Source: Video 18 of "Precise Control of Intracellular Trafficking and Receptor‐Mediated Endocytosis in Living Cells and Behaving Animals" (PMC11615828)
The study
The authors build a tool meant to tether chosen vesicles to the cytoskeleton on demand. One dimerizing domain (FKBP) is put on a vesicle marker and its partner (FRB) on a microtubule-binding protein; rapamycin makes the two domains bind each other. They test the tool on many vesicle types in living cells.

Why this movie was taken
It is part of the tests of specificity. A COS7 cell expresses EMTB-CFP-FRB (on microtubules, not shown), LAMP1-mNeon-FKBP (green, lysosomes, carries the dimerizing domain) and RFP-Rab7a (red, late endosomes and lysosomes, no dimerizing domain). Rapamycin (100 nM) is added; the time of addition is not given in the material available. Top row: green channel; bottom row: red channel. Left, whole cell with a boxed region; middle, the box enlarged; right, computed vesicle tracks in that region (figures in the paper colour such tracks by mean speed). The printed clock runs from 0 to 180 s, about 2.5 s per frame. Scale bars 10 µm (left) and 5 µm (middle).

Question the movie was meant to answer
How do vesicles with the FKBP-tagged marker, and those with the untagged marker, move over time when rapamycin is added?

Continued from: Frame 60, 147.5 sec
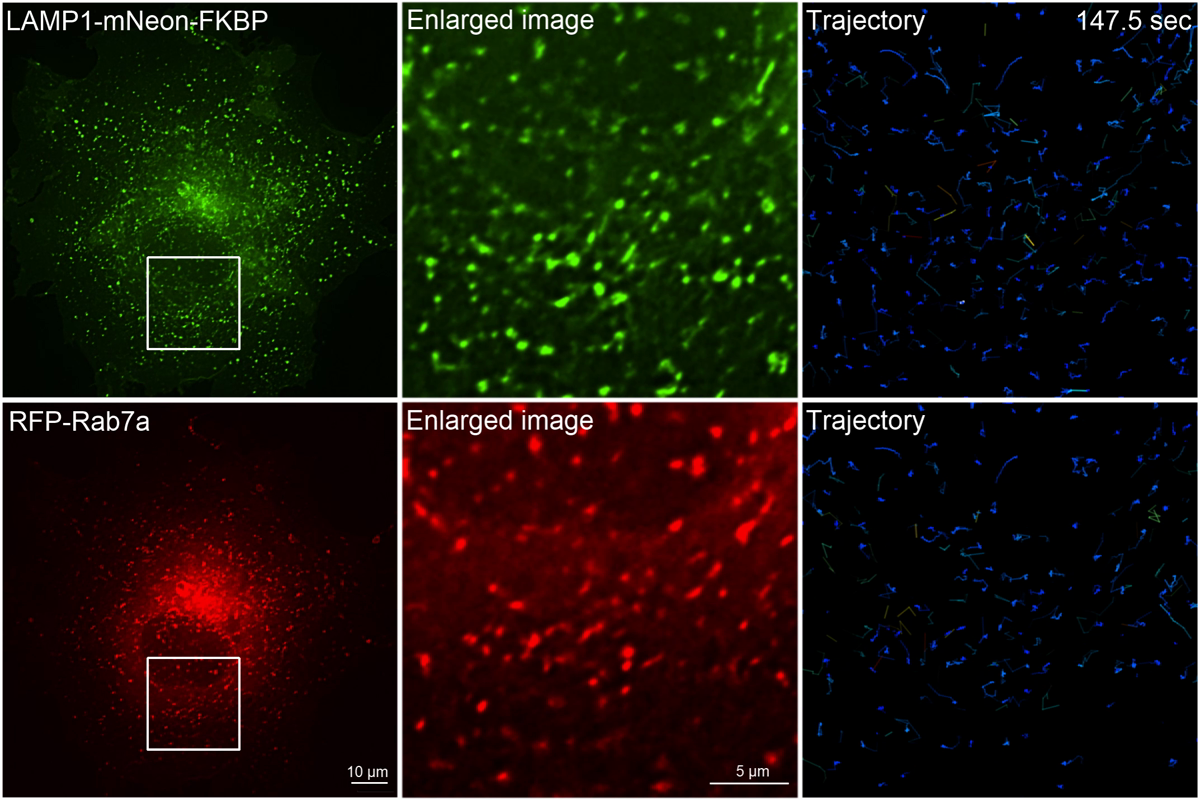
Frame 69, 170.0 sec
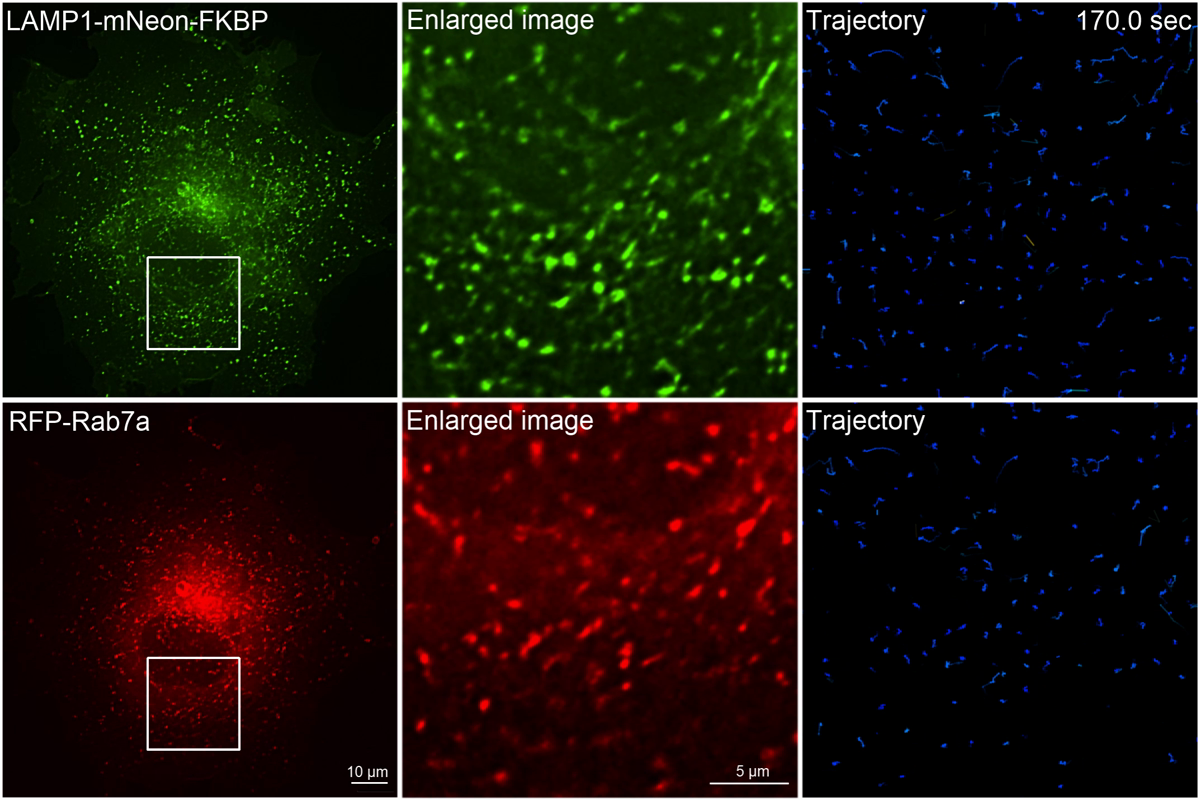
The brake now dominates transport in both populations: 80 s after rapamycin, nearly all vesicles still being tracked are slow and confined. LAMP1 lysosomes keep their positions from 147.5 to 170 s, and the streak nearer the cell centre survives with modest bending, as expected if many FKBP–FRB bonds share the motor load. The one fast LAMP1 track left stays within the same short stretch, favouring a linking error between neighbours over an escaping vesicle. Loss of fast tracks partly reflects old paths leaving the display, but few new ones replace them.

Untagged Rab7a membranes are just as quiet, probably because many also carry LAMP1-FKBP, so the tether stops the whole organelle; reduced motor access to altered microtubules remains possible. The three-lobed Rab7a body opens gradually into a curved, beaded chain without travelling away, which further supports a vesicle cluster, though a stretched tubule could look similar.

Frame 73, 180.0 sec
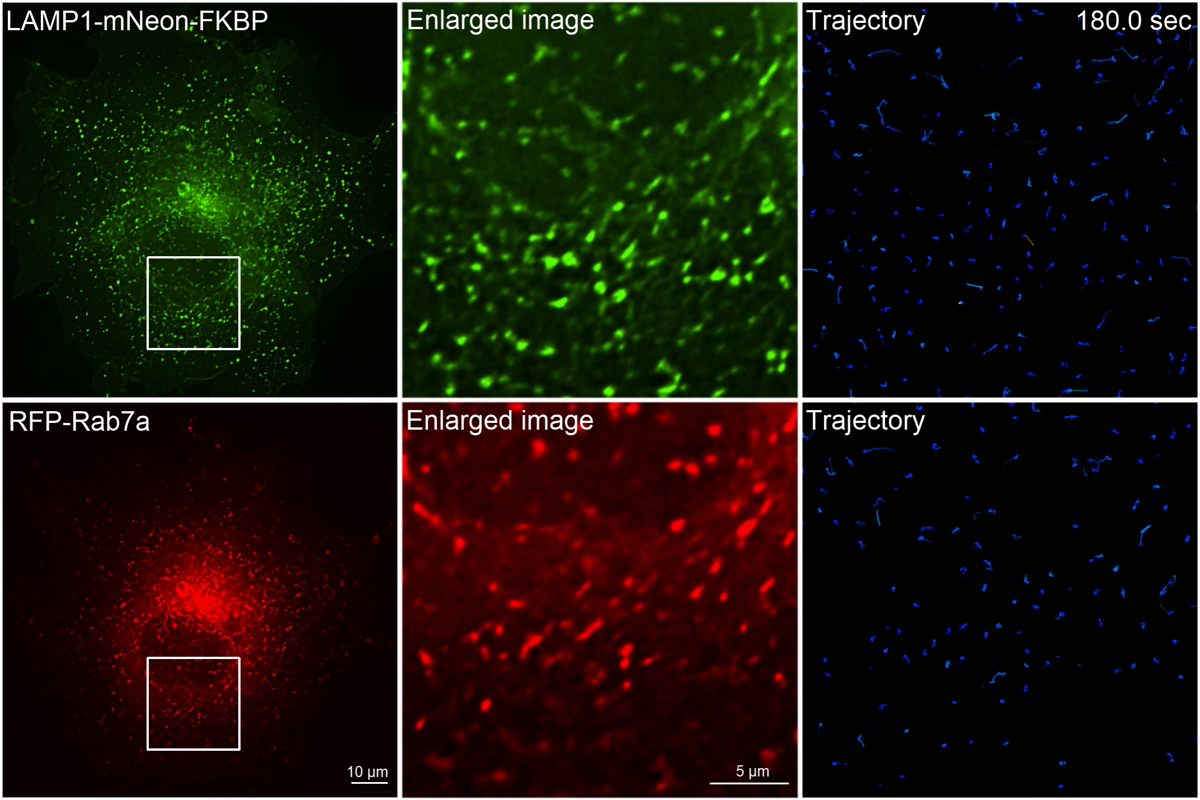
The tether holds to the end of the movie, 90 s after rapamycin: between 170 and 180 s nearly every LAMP1 lysosome and Rab7a vesicle stays at its site, including the curved and hook-shaped LAMP1 bodies. Typical steps are now about 0.06 µm per 2.5 s, a third or less of baseline, in both populations. The curved Rab7a chain over the nucleus opens slightly into separate beads without travelling, again favouring clustered vesicles.

Most Rab7a tracks, including an arc and other longer paths, have a close counterpart in the LAMP1 panel, displaced by the same small offset as the images. Such shared routes indicate that most Rab7a organelles also carry LAMP1-FKBP. Bleed-through is unlikely to explain this, because some of the brightest LAMP1 bodies show no Rab7a.

LAMP1 shows a few other moderate tracks, so some vesicles probably still escape or slip. Overall, motors moved both populations before the drug and few after it. Shared LAMP1-FKBP membrane best explains the arrest of Rab7a. This cell has no non-lysosomal marker, so it does not establish specificity alone; in companion movies of the study, peroxisomes and TGN38 vesicles without FKBP keep moving after another cargo in the same cell is stopped.

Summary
Dynein and kinesins move lysosomes and late endosomes along microtubules in stop-and-go fashion. From 0 to 90 s, without drug, most LAMP1 and Rab7a vesicles jiggled locally while a minority ran at about 0.3–1 µm/s. Rods, chains and contacts formed and broke within seconds, probably through motor pulling and vesicles meeting on shared tracks. About three-quarters of the bright Rab7a puncta coincided with LAMP1 from the start (chance about 15%), and several ran or changed shape together with it.

Rapamycin, added at 90 s, should bridge FKBP on LAMP1 to FRB on microtubule-bound EMTB. Slowing began between 95 and 97.5 s, was half complete after about 10–12 s and about 90% complete by 112.5 s, with the same time course in both channels. Many crosslinks per vesicle probably outweighed motor force. Rab7a, though not tagged itself, most likely stopped because its organelles carry LAMP1-FKBP. Some local reshaping and a few moderate tracks persisted, but by 170–180 s nearly all tracks were short and slow. The overall spread of vesicles through the cell changed little, so the tether mainly fixed them where they were.

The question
The movie answers the motion question clearly: both populations moved before rapamycin and nearly stopped after it, in the enlarged region and across the cell. The 37.5 and 67.5 s frames show mixed fast and slow tracks in both channels. At 112.5 s old fast tracks still linger on display, although the vesicles already hold position; by 180 s almost only short, slow tracks remain.

It answers specificity only partly. Rab7a stopped too, so the tether acts on the organelle rather than on one marker. Overlapping puncta, shared tracks and an organelle taking the same Y shape in both channels point to shared membrane. Bleed-through is unlikely, because some bright LAMP1 bodies lack Rab7a. This cell has no unrelated marker, but companion movies do: peroxisomes kept moving while TGN38-FKBP vesicles stopped, and untagged TGN38 vesicles kept moving while a tagged PCM1 fragment stopped. A general block of transport is therefore unlikely. The few Rab7a vesicles without detectable LAMP1 were not shown to escape.

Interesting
1. Rab7a bodies became more elongated and more nearly parallel after rapamycin (elongated share about 10% before, 14–16% from 105 s). LAMP1 bodies did not clearly: their share rose to about 17% at 75–87.5 s, before the drug, and was about 11–13% after it. Shared membrane may be held along microtubules, or motors may stretch anchored vesicles. My confidence in the Rab7a change is moderate, in its cause low. Imaging EMTB-CFP together with the vesicles, and repeating with motors inhibited, would test this.

2. Faint linear LAMP1 signal between vesicles rose only slightly, most at 105–135 s, and Rab7a lines rose slightly too. In a companion movie FKBP-Rab5b lit up filaments several times more strongly, perhaps because Rab5b has a cytosolic pool that can coat microtubules, whereas LAMP1 is anchored in membrane. The weak LAMP1 lines could be tubules or small carriers held on the track. My confidence is low, since focus could contribute. EMTB imaging and super-resolution would help.

3. A Rab7a body over the nucleus became Y-shaped by 125 s, then three-lobed, then a beaded chain, without travelling, and LAMP1 followed each shape as separate puncta. Tethering may stop transport yet permit local rearrangement. I am fairly sure it reshaped; a vesicle cluster is more likely than one membrane. Photoactivating Rab7a on one lobe, or correlative electron microscopy, would test continuity.

